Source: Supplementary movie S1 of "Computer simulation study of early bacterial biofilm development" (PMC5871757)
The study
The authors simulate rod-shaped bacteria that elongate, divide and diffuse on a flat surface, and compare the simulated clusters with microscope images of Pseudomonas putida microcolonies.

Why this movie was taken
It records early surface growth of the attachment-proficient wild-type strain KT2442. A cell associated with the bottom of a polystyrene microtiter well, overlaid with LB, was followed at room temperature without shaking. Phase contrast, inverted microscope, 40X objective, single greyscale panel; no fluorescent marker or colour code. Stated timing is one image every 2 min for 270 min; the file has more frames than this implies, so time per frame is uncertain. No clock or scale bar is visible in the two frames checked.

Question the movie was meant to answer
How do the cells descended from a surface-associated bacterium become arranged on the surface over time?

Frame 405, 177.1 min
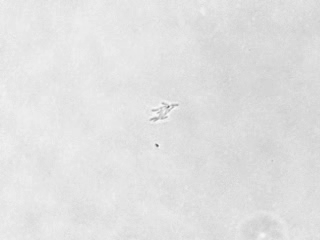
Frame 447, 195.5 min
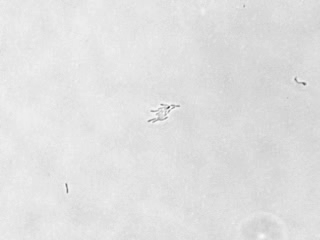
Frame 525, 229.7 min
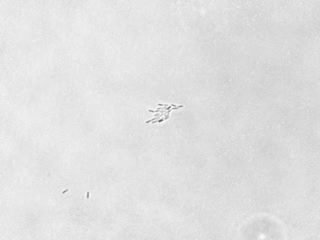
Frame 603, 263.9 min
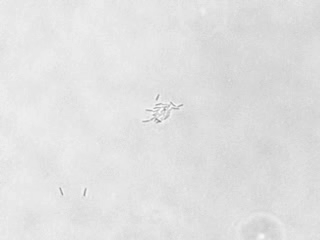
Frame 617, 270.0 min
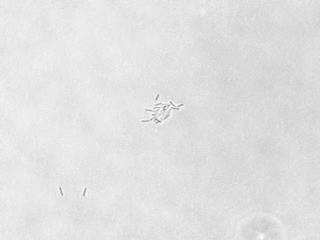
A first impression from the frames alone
A newborn sister swings widely just after separation and then settles while staying attached. Seen: the mother keeps one site and changes angle only gradually from about 185 to 216 min. Once the sisters are separate (223.5 min), the sister at the original site swings from one side of vertical to the other between 229.7, 231.4 and 238.9 min. It then stays close to vertical at 246.8 and 254.2 min and is only slightly tilted at 262-270 min. The distance between the two sisters hardly changes over this period. Established: in Pseudomonas, early attachment can be polar and reversible, and sisters can differ in cyclic-di-GMP and flagellar state after division. Inference: attachment may loosen around cell separation and firm up again within about half an hour, as if each newborn repeats the reversible-to-firm transition. The notes describe loose tethering but not that the swinging shrinks with time. Images are sparse and a longer rod also swings less through simple drag, so this is suggestive only.

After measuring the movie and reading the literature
One newborn bacterium turns, then lies still
After one isolated Pseudomonas putida cell divided, one of its two daughters turned by tens of degrees between exposures for about 15-20 minutes and then held its angle; the cause was not tested and a single cell could do this by chance.

Limits first: a clear swing-then-settle was seen in one of two sisters from one wild-type division. No second isolated wild-type division was found, and the movie carries no adhesin, cyclic-di-GMP or flagellar marker, so the cause is untested.

The observation itself is in the pixels. In every unique exposure the daughter that stays at the mother's site changes angle by about 54, 60, 84, 4, 79, 2 and 44 degrees, then by no more than 10.5 for ten exposures. The first step depends on which daughter is linked across one gap. The quiet phase begins about 15-20 minutes after separation. The image changes only once per six file frames, so the clock is uncertain by about a quarter. Drift and focus do not explain it, and neither does growth: the rod was about a tenth longer, and a drag-only model almost never gives such small late steps. The cell holds one angle, jumps, and holds another, turning near its middle rather than about a pole, which does not support the polar tether in the reader's reason.

Several measurements narrow the story. The other sister is first found over 20 pixels away, turns once, is mostly steady, and slips 20 degrees late; its decline is not significant. The mother, absent before frame 421, made early steps of 33, 23 and 24 degrees, so it was not 'only gradual'. A wild-type cell first seen beside the colony at frame 545 never swung.

The delta-fleQ movie is mixed. One mutant mother was quiet for ten steps, loosened three exposures before its daughters were resolved apart, and its site daughter then made 18 steps of 5-88 degrees without settling. A second mutant mother was already turning widely before it divided. So swinging needs no flagellum there, but it is not special to newborns. The early steps of the wild-type and mutant daughters do not differ; the late ones do, with one cell each.

Slipping and re-forming of a few surface bonds is the best physical account, by inference; chance clustering of slips is a serious rival, and a repeated program in each newborn is not shown. The source paper does not report it and treats wild-type cells as nearly motionless. The nearest known work reports new poles without adhesive links, adhesion maturing over a cell cycle, and daughters repositioning after septation; tethers that re-bind within minutes are also known. What is left is one slow, fading sequence in one P. putida daughter. Many isolated divisions at second-scale intervals with labelled LapA would decide it.

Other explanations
1) Chance: rare slips of a weakly held rod that happen to cluster early (about 0.3). For: n=1, the other sister's late 20 degree step, a non-newborn S2 mother that swung. Against: five of seven early steps large, none of the next ten. 
2) Longer rod, more drag: rejected as sole cause; length rises only about 10% across the change, P<=5e-5. 
3) Flagellar spinning that later stops (about 0.1): 2-min sampling cannot exclude it in wild type. Against: near mid-cell pivot; swinging also in non-motile delta-fleQ. 
4) Push or buckling at septation: may explain the parting at frame 511 and the first jump, not a 44 degree step 15 min later with sisters about 20 px apart. 
5) Drift, defocus or repeated frames: rejected.

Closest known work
Nearest: PMC5856753 (passages opened): E. coli and P. aeruginosa adhere more at the old pole, new poles start free of adhesive links in its model, old-pole adhesion fully matures over one cell cycle, and daughters reposition rapidly after septation. Same: rearrangement at division, adhesion building later. Left as new: repeated swings fading over 15-20 min in one isolated P. putida daughter. 
PMC5491521 (passages opened): adhesion firms within minutes through tethers that detach and re-attach; the same likely mechanism, but vibration of adhering bacteria, not division. 
PMC7042694 (passages opened): P. aeruginosa families stay reversibly attached across divisions; residence and appendage activity, not fading angle steps. 
PMC5026340 (abstract only): fleQ loss impairs P. putida attachment.

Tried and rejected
Pole pivot. Drag-only null. Drift and defocus. Wild type against delta-fleQ: last ten steps differ (p=0.0006, steps not independent) but first seven do not (p=0.41), one cell each. Automatic tracking at 10 s: S3 has only 9 sharp frames, 28 tracks, 2 flagged (an 88/87 flip that looks like segmentation error and one with steps 12, 13, 16, 47, 18 left unresolved); S4 11 tracks, 1 flagged, also an 88/90 flip; S5 one track. Neither test speaks to division. Cell beside the colony as a second settling case: it never swung.

